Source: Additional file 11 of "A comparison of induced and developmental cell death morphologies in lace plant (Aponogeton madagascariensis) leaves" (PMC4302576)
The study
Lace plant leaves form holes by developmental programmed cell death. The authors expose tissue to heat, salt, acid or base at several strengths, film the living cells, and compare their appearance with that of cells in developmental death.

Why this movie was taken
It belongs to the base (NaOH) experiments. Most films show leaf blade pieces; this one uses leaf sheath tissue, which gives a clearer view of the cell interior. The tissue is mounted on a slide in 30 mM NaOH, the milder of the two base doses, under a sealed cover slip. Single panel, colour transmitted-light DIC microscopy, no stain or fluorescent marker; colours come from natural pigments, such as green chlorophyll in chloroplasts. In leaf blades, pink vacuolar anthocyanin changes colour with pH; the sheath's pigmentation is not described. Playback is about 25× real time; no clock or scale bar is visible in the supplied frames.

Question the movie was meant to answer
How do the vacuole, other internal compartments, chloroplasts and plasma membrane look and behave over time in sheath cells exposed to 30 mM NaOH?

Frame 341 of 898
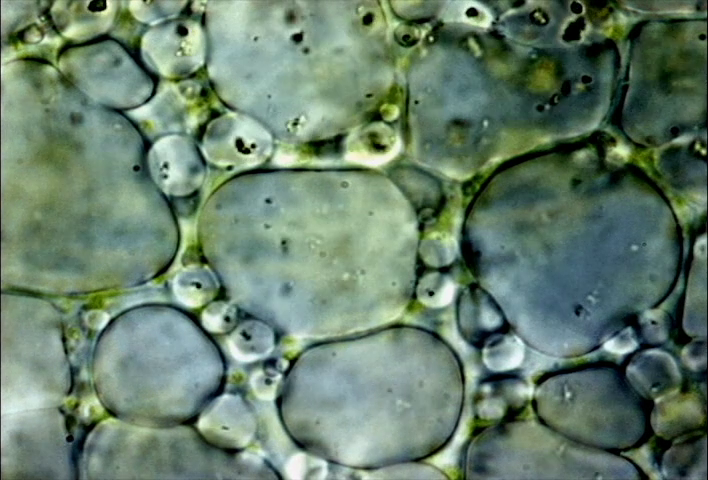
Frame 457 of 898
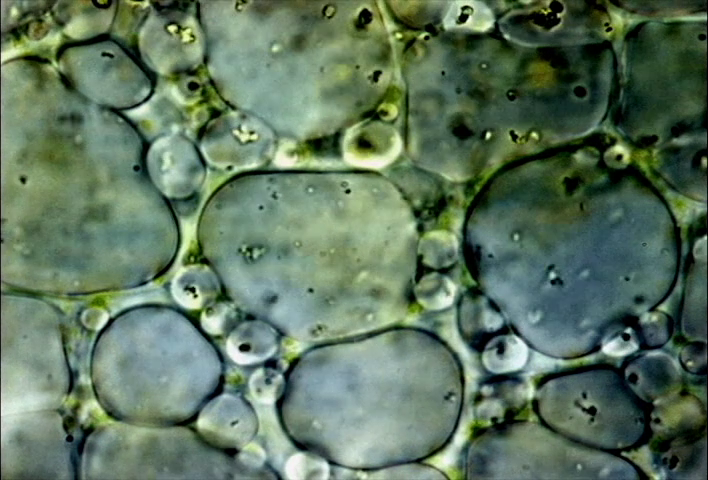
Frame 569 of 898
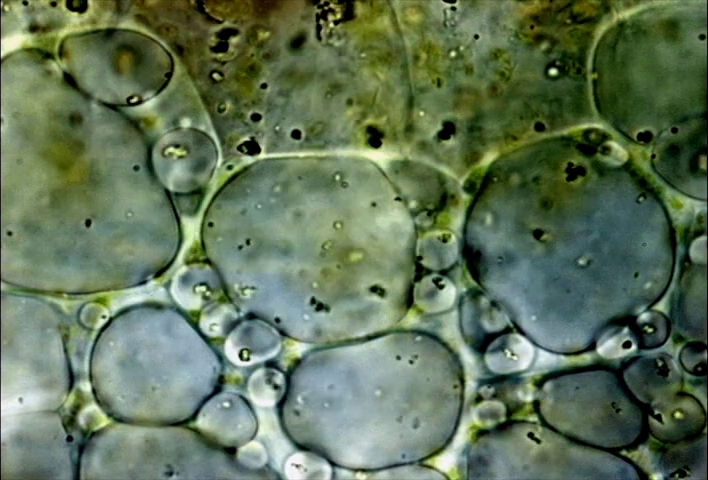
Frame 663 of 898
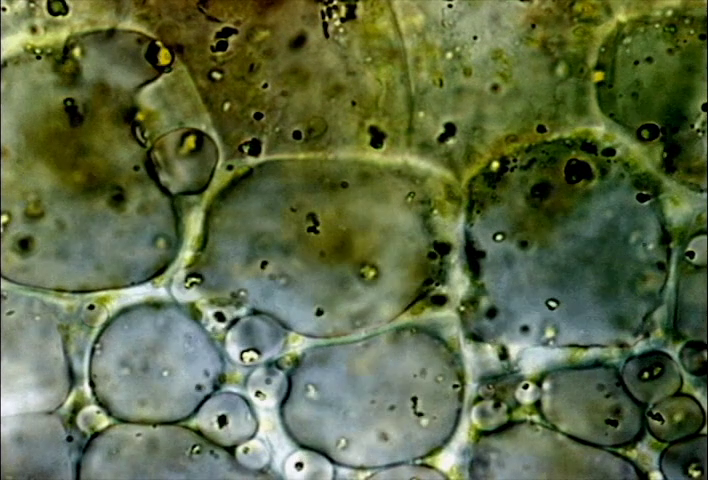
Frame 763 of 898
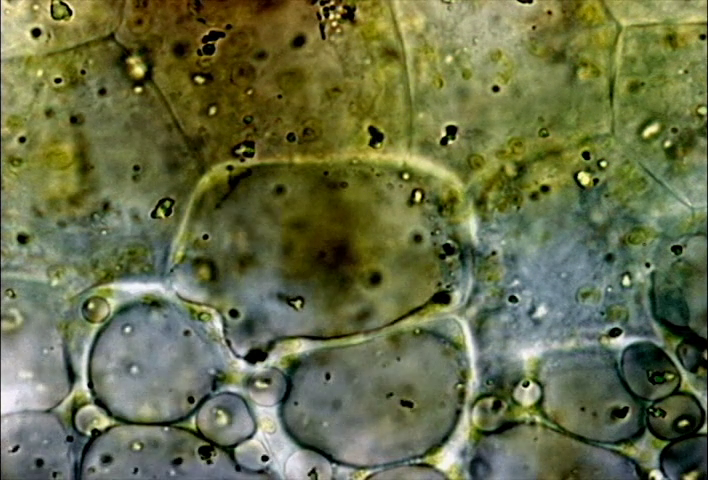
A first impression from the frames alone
A survivor's wall bows away from its vesicles, indirect evidence that its plasma membrane still holds pressure. The plasma membrane is never resolved, but after the top central cell collapses, the wall of the left cell appears as a smooth outward curve with a wide, mostly clear zone between it and the rounded vesicles. The wall is therefore bowed even where the tonoplast does not seem to push on it. Inference: pressure is carried by cytoplasm behind an intact plasma membrane, so the membrane was still semipermeable in a cell whose sap already held precipitates. The zone could also be swollen cytoplasm. When this cell collapses by about 690 the wall straightens. This offers a way to time plasma membrane function without seeing the membrane.

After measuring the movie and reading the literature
Surviving cell's wall bulges into dead neighbour
When a plant cell in alkali dies, the wall it shares with a surviving neighbour bulges toward it and goes back when the neighbour dies too; in three cells this happened across a strip of cytoplasm, which hints, without proof, that the outer membrane still held pressure.

The membrane claim needs a dye, a membrane marker or z-stacks. None is available, so it stays an inference.

What is seen: sheath cells die one after another in dilute alkali. When the top central cell ruptures at about 490-510, the wall it shares with the left cell moves outward and stays out. Against its final straight position it stands 34 px out at frame 513 and 39 px from 603 to 677. A clear strip, flanked by an oval and a round vesicle, lies between wall and main vacuole. The first reader's observation is real, not drift.

The simplest biology is a pressure difference: the dead cell is slack and its neighbour is not. All 6 walls that I chose to trace, 2 here and 4 in the leaf-blade film at the same dose, bow toward a dead cell and return later. They were picked by eye and all come from 30 mM NaOH. The water control, with no deaths, shows none at the 4 frames viewed.

Does the plasma membrane still hold? In 3 of the 6 walls the vacuole stands clear of the bowed wall. A tonoplast bears little pressure itself, so cytoplasm behind a working membrane is the slightly better reading. Several measurements go against it. In the left cell, curvature is concentrated beside the vesicles and the wall between is flatter (radius 270-590 px) than an even arc over the full span (about 110 px), so vesicles may prop it. In file 10 about 40% of the bow is lost as the gap widens. In the central cell about half of the fall comes before the vacuole breaks. Gradual leakage or a swollen cytoplasmic gel would fit too.

The proposed use, timing membrane failure from wall shape, is weak. In the left cell a straight line appears at 693 while the bowed line remains, moved about 2 px and dimmer, until at least 713-719, after the vacuole has broken down. In file 10 release coincides with tonoplast collapse; in the central cell it is spread across it. Three cells give three timings.

The source paper does not mention the bowing. It says that the membrane did not retract and was not believed intact at death; Figure 4 shows cells at 0 h and after death. The nearest opened work (PMC4802709) shows, with dyes, shrunken vacuoles in enlarged cytoplasm that still holds dye. What is left as new is a wall-shape sign of late turgor in three alkali-treated cells: ordinary mechanics, modest interest.

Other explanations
Vesicles, or vacuole above or below focus, prop the wall: for, curvature sits beside the two vesicles and the span between is flatter; against, the bow hardly changes after the oval vesicle opens at about 649 (39.4 to 39.1 px), and file 10 bows across a gap with no such vesicles evident. About 0.3 as the main cause in the left cell. Flattening alone is not decisive: the central cell has a flat top and rounded corners with a nearly full vacuole.
Swollen cytoplasm (gel or Donnan pressure) without a semipermeable membrane: not excluded, about 0.15-0.2.
Gradual pressure loss through an already leaking plasma membrane: fits the weakening bow in the central cell and file 10; not excluded.
Slow wall relaxation or permanent stretch: fits the lingering bowed line, not the fall to baseline within about 10 frames in file 10. About 0.15, late phase only.
Two depths of one wall: likely explains two lines coexisting at 693-719; needs z.
Drift, focus or splice artefact: about 0.03 for the bow; whole-frame sharpness is stable. Step changes at 693 and 719-723 may include focus shifts.

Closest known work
Nearest opened: PMC4802709 (passages): in rice sheath cells beside wounded ones the vacuole shrinks and the cytoplasm enlarges while still holding fluorescein, so the state 'shrunken vacuole, wide cytoplasm, membrane still holding' is known, and with a dye. Left as new: the wall bow and its return in lace plant under NaOH.
PMC3466136 (opened, passages): developmental death in lace plant, tonoplast rupture to plasma membrane collapse about 20 min, Evans Blue for membrane integrity. Same question of order; different trigger and readout.
PMC4302576 (opened): the same films, no wall bowing.
PMC6900583 (opened; no relevant passage returned): plant cell ablation review.
PMC5841943 (abstract only): cells bulge under turgor stress.
That living cells bulge into dead neighbours is general knowledge in plant mechanics; my searches did not return an open paper showing it.

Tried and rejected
Even-arc test of the clear-zone wall: came out against simple uniform loading, though the boxy central cell means it cannot decide. Clean straightening at about 690: rejected; a second line appears and the old one lingers. My contrast measure failed to follow the bowed line after about 719. Order of wall relaxation and lysis in the central cell: the vacuole leaves the wall at 787-807; on re-reading the plot, the wall falls about 23 to 31 by 809 and 31 to 38 after, so my first statement that most relaxation (about 6 px) followed the vacuole's retreat was too strong and is withdrawn. The common release with tonoplast collapse holds in 1 cell only and is dropped as a general claim. Not run: dye, membrane marker and z tests (impossible here); wall tracing in files 2, 9 and 12; other films (heat, NaCl, 12 M HCl, developmental) not opened.

